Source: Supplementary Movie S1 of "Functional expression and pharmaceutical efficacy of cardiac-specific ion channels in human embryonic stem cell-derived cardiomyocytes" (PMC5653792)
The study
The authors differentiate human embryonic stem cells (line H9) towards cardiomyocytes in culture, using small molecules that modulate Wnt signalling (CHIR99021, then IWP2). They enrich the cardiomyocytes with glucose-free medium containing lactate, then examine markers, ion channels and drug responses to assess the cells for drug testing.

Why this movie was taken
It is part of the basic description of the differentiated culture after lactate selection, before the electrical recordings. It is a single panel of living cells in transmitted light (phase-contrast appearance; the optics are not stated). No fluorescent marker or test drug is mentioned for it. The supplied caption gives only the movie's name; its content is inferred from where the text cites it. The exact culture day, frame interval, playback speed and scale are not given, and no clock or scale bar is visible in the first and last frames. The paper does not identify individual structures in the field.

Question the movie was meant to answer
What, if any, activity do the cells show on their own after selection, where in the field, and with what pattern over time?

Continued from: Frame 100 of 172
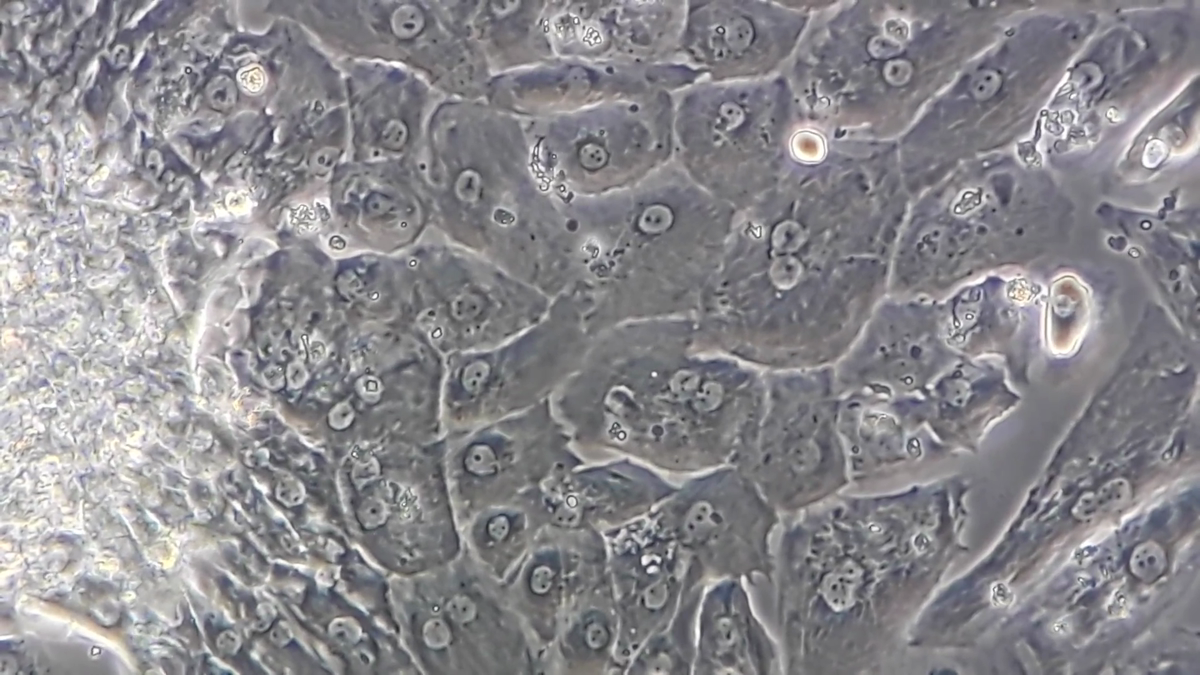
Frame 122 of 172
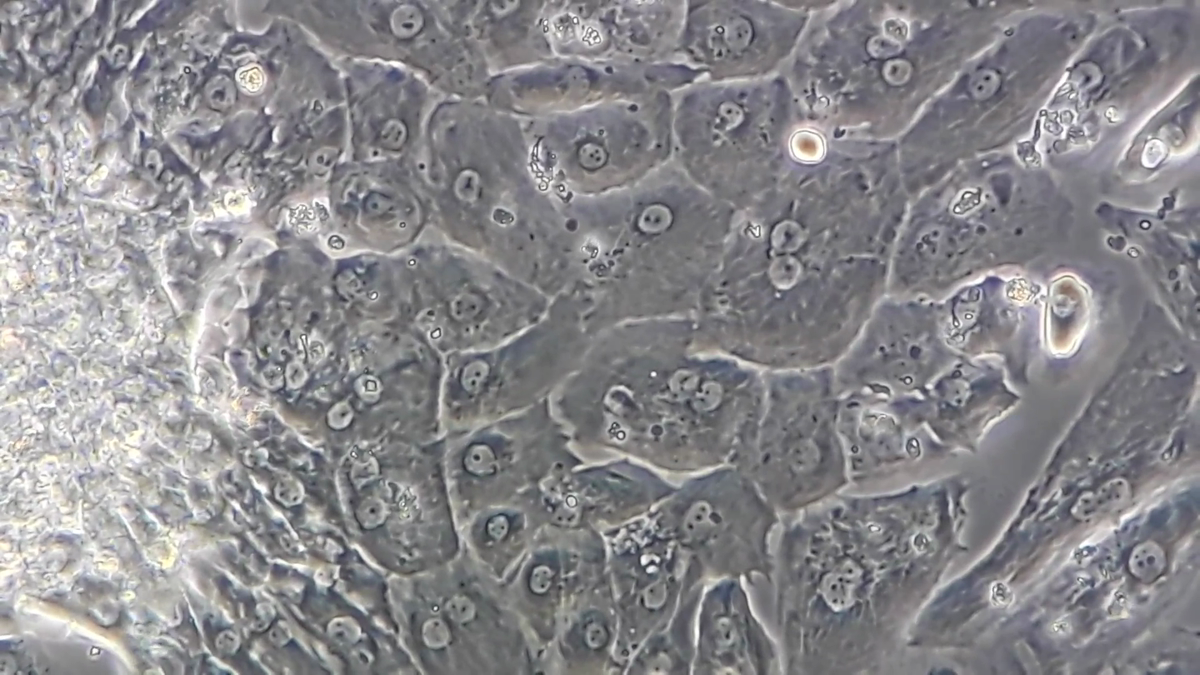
The culture stays at rest, and no second contraction starts in the flat sheet or at the margin of the dense mass. The binucleate cells that wrinkled earlier keep smooth cytoplasm and sharply outlined nuclei. Elongated cells beside the mass move only with the slight drift shared by the whole field.

The quiet is shared: no single cell twitches while its neighbours rest. Independently paced cells would probably fire at scattered times, so this fits coupled cells waiting for a common trigger, though it does not prove coupling. Calcium is probably low throughout, and the pacemaker currents, if active, have not reached threshold.

About 100 frames have now passed since shortening began. At ordinary video rate that would be three to four seconds, a slow rhythm compared with many human stem-cell-derived cardiomyocyte cultures, but the frame interval is unknown. A single isolated contraction also remains possible.

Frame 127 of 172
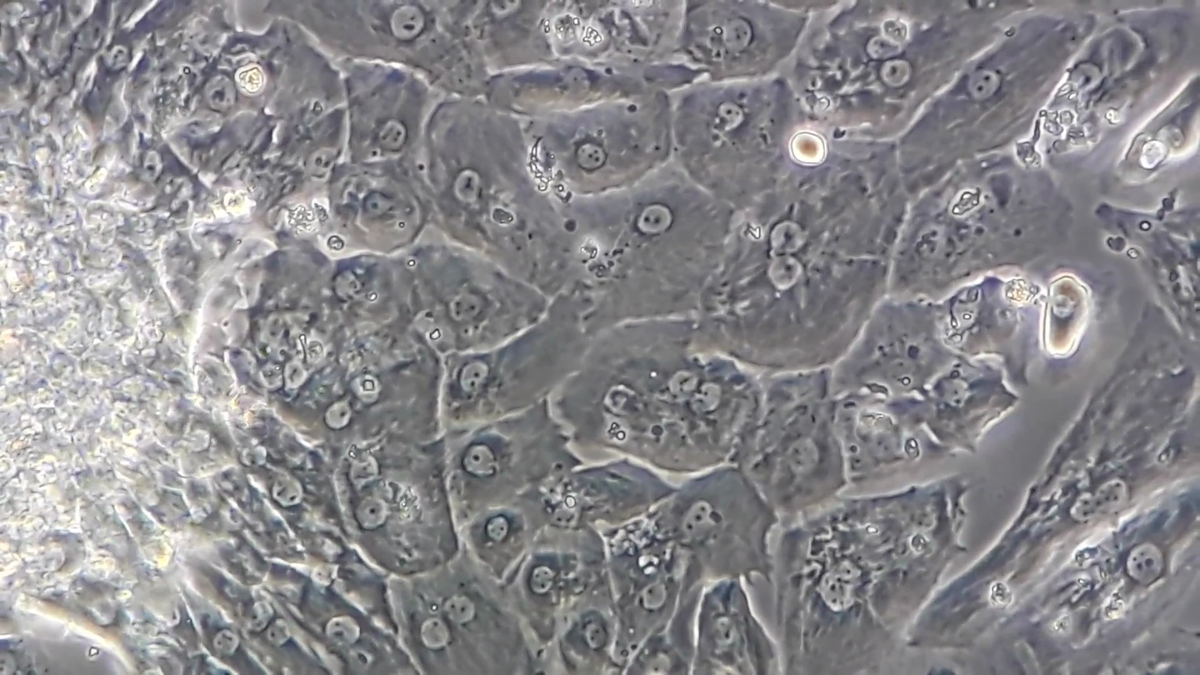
The culture starts its second contraction, so the first was not an isolated event. The order of the first beat returns: the cell with paired nuclei above the upper binucleate cell, the granule-rich cell bordering the gap and cells across the gap lead within about a frame of one another. The central binucleate cell begins to crumple just behind them. The upper binucleate cell has only faint new folds, and its smooth neighbour stays flat, as before.

The dense mass joins these leaders, its opposite margins already closing by nearly half of the amount seen in the first beat.

Calcium has probably risen quickly and engaged myosin in the same cells. Their near-simultaneous return after a shared rest strengthens the case for a common electrical trigger spread through gap junctions, but leading mechanically does not make a cell the pacemaker, whose site cannot be identified. The two onsets lie about 104 frames apart in the sheet and the mass alike, a first estimate of the beat interval; regularity would need a third beat.

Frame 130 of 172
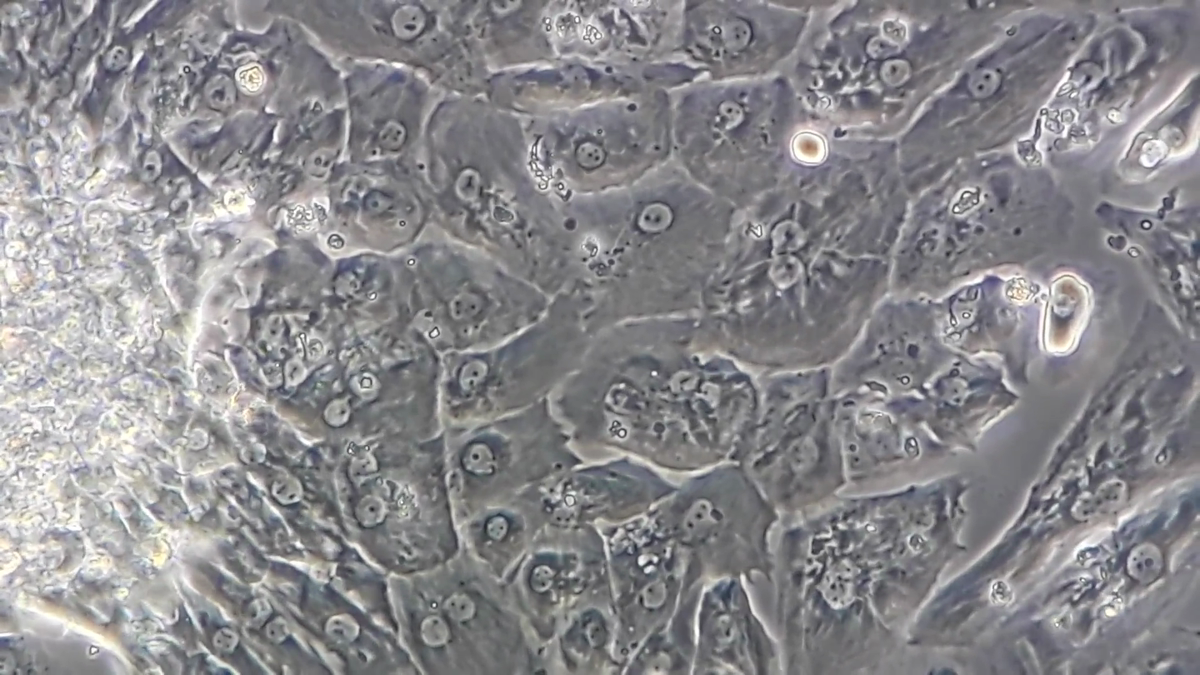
The second contraction deepens, and the same flat-sheet cells shorten as in the first beat. In the upper binucleate cell, still early in its slow rise, ridges now radiate from the paired nuclei, and the central binucleate cell's folds crowd its nuclei. The neighbour nearer the dense mass, only faintly textured at onset, now wrinkles beside its nucleus, and cells across the cell-free gap roughen further. The smooth cell between them stays flat again, so its passivity is more likely a lasting property, such as few or no myofibrils, than a missed activation.

The dense mass does most of its shortening here. Its opposite margins close to about nine tenths of their final approach, so in these few frames it outpaces the upper binucleate cell, which is nowhere near its peak.

In the sheet, cell borders barely move, so the shortening is nearly isometric at the cell edge: myosin probably keeps pulling while junctions and adhesions carry the load. Wrinkling builds over successive frames, which suggests that force is still rising behind an earlier electrical and calcium signal. No cell relaxes yet.

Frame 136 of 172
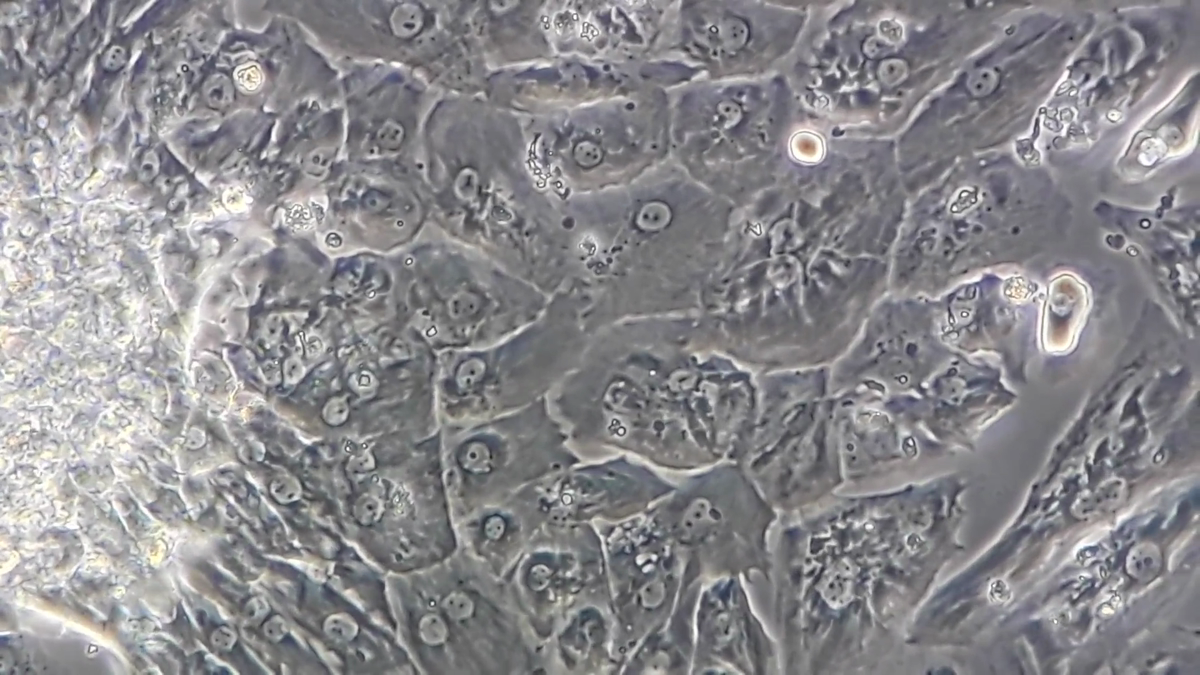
The second contraction reaches full or nearly full strength in most cells and holds. The cell with paired nuclei above the upper binucleate cell and the cells across the gap level off, and folds across the gap are sharply defined. The upper binucleate cell is still on its slow rise: its ridges deepen and reach farther from the nuclei. Most of the deepening elsewhere comes early, and no cell visibly smooths by the end. Calcium has probably passed or is near its peak in the cells that lead, while cycling cross-bridges keep tension high.

The margins of cells facing the gap retract only slightly even though no neighbour restrains them there. Adhesion to the dish therefore probably bears much of the load, more than junctions alone.

The dense mass also completes its shortening and holds, its margins about as close as in the first beat, so its strength is similar in both. The build-up followed by sustained folding resembles the first beat; relaxation should come next.

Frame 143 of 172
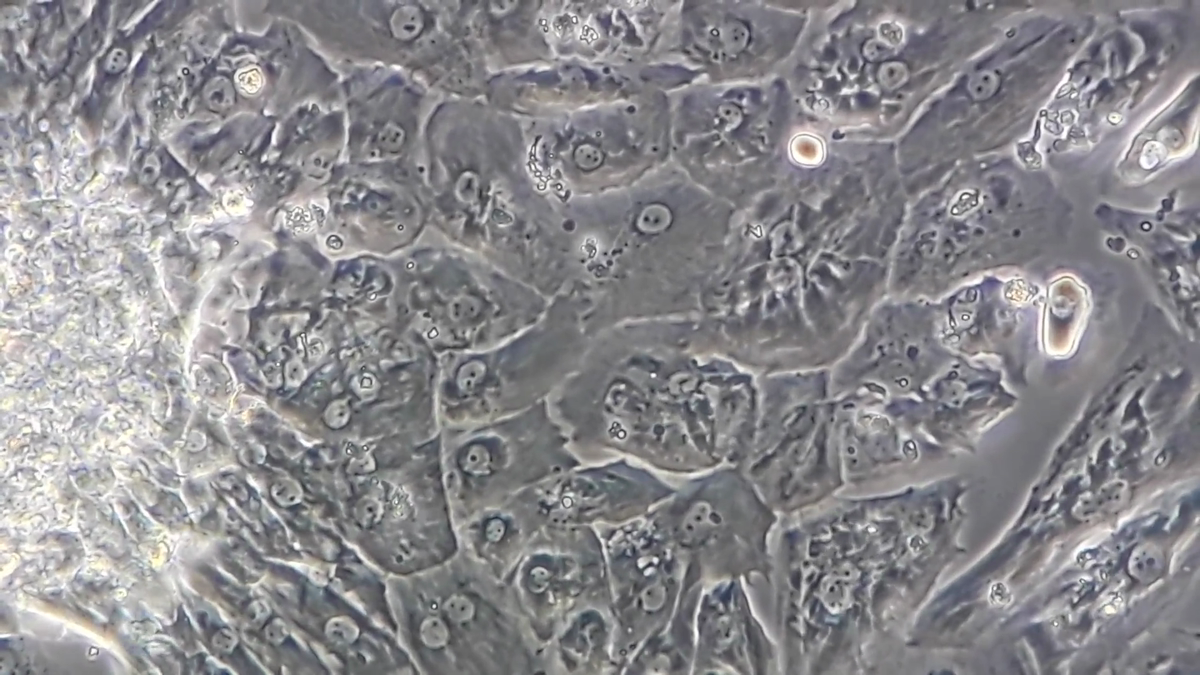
Contracted cells part company again: most hold their shortening, one begins to relax and another is still tightening. The granule-rich cell bordering the gap passes its peak and starts to ease, as it also did first in the first beat. In the upper binucleate cell, ridges around the nuclei continue to lengthen toward the lower edge. The central binucleate cell and those beside and across the gap largely keep their folds. Their borders hold, and the smooth neighbour stays flat. The triangular cell near the dense mass is now folding, late again.

The margins of the mass stay drawn together, with no recoil.

Shortening began about 17 frames ago. At the same stage the first beat showed the same mixture, so this hold does not suggest an abnormally long beat. Calcium may already be falling, but enough cross-bridges probably remain attached and cycling to sustain tension; mechanical relaxation is known to lag behind the calcium decline in cardiomyocytes.

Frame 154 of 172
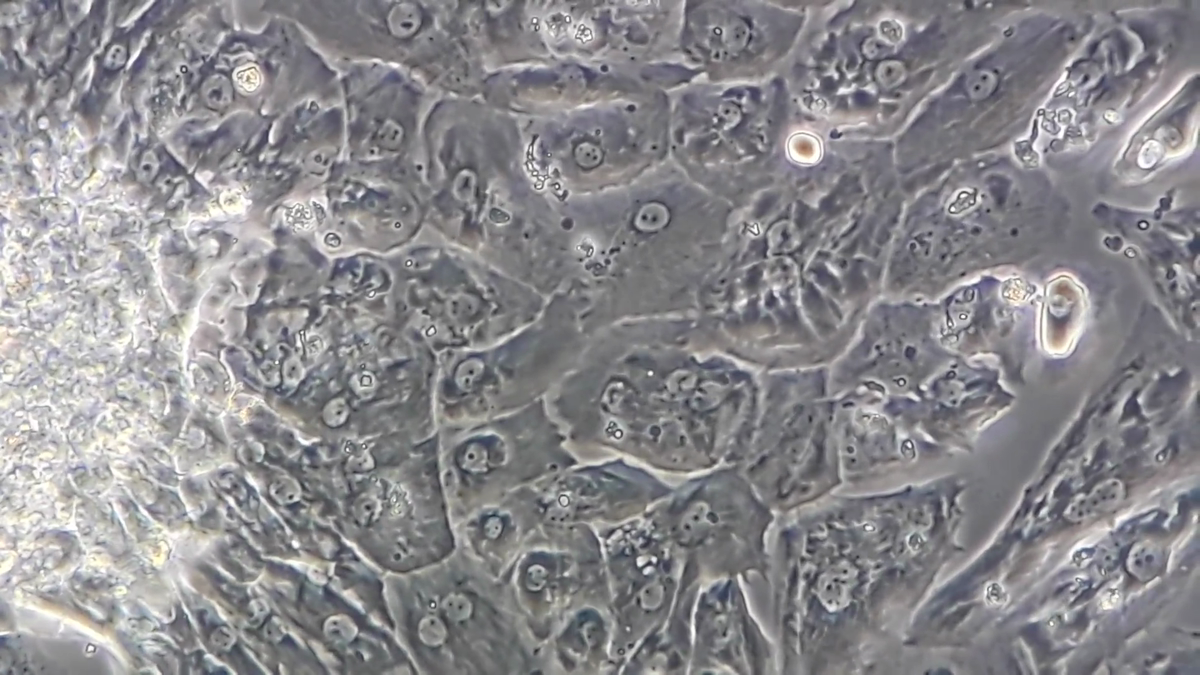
The second contraction begins to relax in part of the sheet, while the upper binucleate cell reaches its peak. The granule-rich cell bordering the gap is largely smooth. The central binucleate cell flattens rapidly near the end, its nuclei easier to trace, and a cell across the gap shows a clearer nuclear outline. In the upper binucleate cell, ridges still cross the cytoplasm and now reach closest to the lower edge; it has not yet started to let go. The triangular cell near the mass is also still strongly folded, and the smooth neighbour stays flat.

Where cells relax, calcium has probably fallen far enough for cross-bridges to detach faster than they re-form, letting elastic structures flatten the cytoplasm. The upper cell also peaked late in the first beat, so its late release is probably a property of that cell, such as slower calcium handling or more myofibrils, rather than chance.

At the end the margins of the dense mass start to move apart, the first sign of its release. About 28 frames after onset, this order matches the first beat, so the time course appears reproducible.

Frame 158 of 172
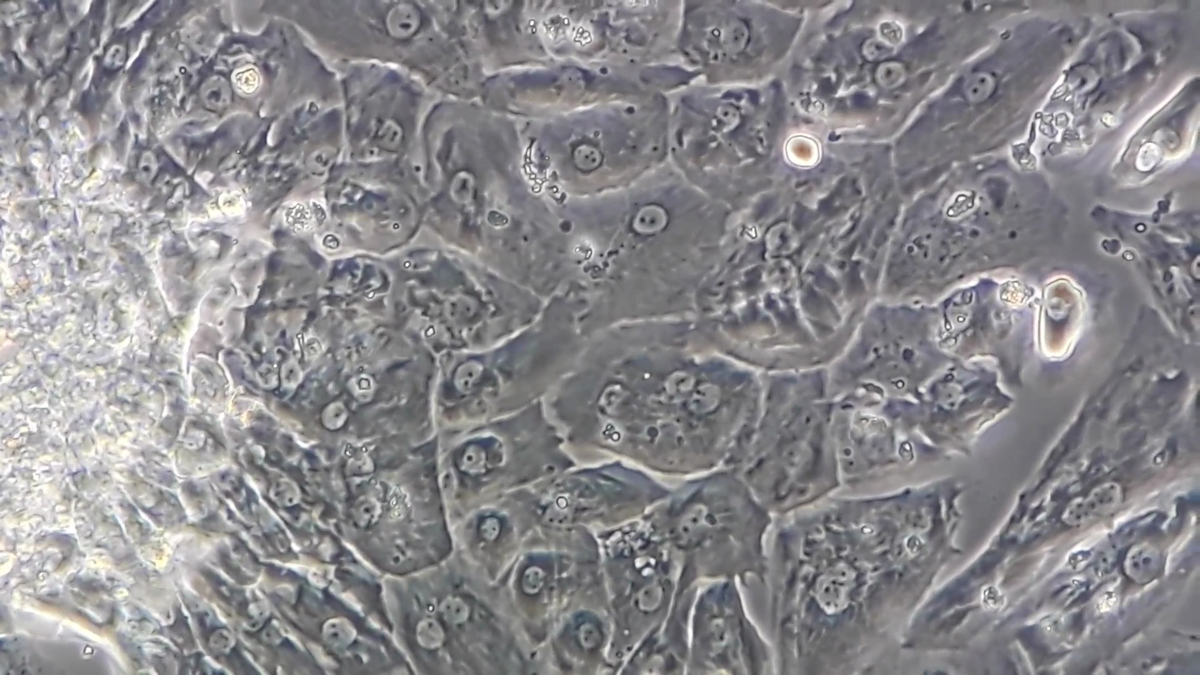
The dense mass now lets go, releasing about half of its shortening within four frames. Its upper and lower margins move apart steadily and approach their resting separation, the reverse of the closing at onset. That opposed movement cannot come from a shift of the view and fits elastic recoil as cross-bridges in the mass, or in the cells anchored around it, detach.

The flat sheet keeps relaxing too. The central binucleate cell is almost flat, its nuclei cleanly outlined, and cells across the gap lose most of their folds. The upper binucleate cell has just begun to smooth around its upper nucleus while folds still cross its lower half. The triangular cell near the mass remains folded, so some sheet cells hold tension after the mass has given up most of its own.

About 32 frames after onset, the first beat had reached a similar stage, with the same cells lagging. The relaxation is therefore repeating closely, but two beats cannot establish a regular rhythm.

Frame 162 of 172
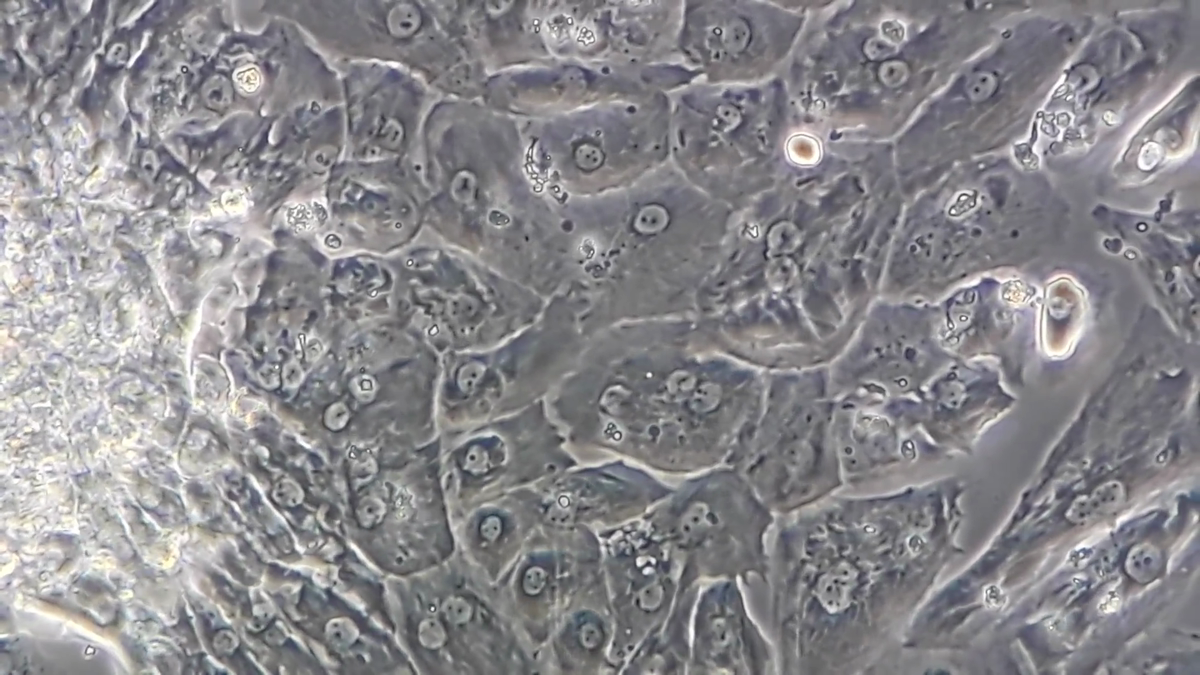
The upper binucleate cell now releases quickly, losing about half of its wrinkling by the end of the interval. Its second nucleus re-emerges from the folds beside the first, and the ridges around both grow shallower, although folds persist along the lower edge, the last part of this cell to flatten in the first beat too. Cross-bridges are probably detaching around the nuclei while some tension remains below. The central binucleate cell is already flat and stays so, and the smooth neighbour is unchanged.

The margin of the dense mass passes its resting position. Elongated cells below it move outward beyond where they lay before the beat, as they did at this stage of the first. Sheet cells that are still folded nearby may be drawing the slack margin toward them, with elastic rebound as an alternative.

About 36 frames after onset, the upper cell is half relaxed, just as it was 36 frames into the first beat, so its slow cycle keeps time from beat to beat.

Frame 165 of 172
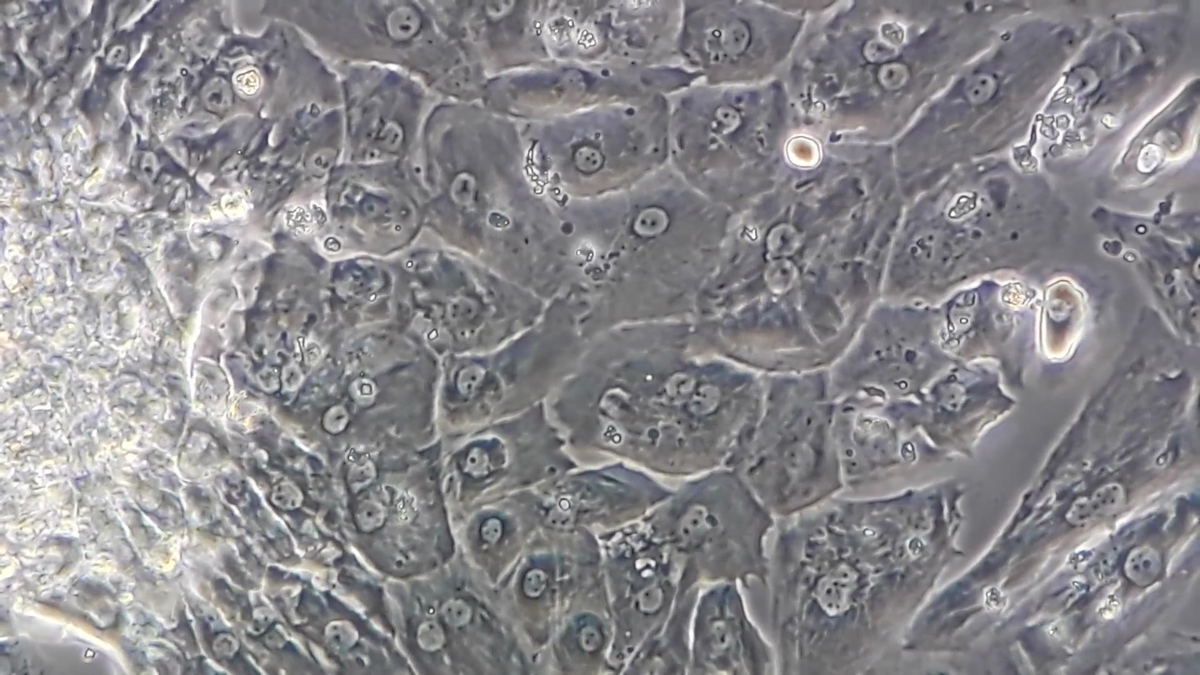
The second contraction is nearly over in the upper binucleate cell, but a few late cells still hold folds. In the upper cell the ridges continue to fade, both nuclei stand out with clean outlines, and only shallow folds remain toward its lower edge. Too few cross-bridges probably remain there to crumple the cytoplasm strongly, while intact borders and adhesions let elastic structures draw it flat. The central binucleate cell stays smooth and does not contract again.

The triangular cell near the dense mass keeps much of its wrinkling, so the upper cell is not the only late relaxer. Elongated cells below the mass stand at about their furthest outward, roughly a tenth of a nuclear diameter beyond rest, while these neighbours remain folded. That coincidence, seen in the first beat too, supports late-relaxing cells tugging on a mass that has already slackened, though passive compression of those cells by the recoiling margin would look similar.

About 39 frames after onset, the stage matches the first beat. Differences in relaxation between cells are therefore local and reproducible.

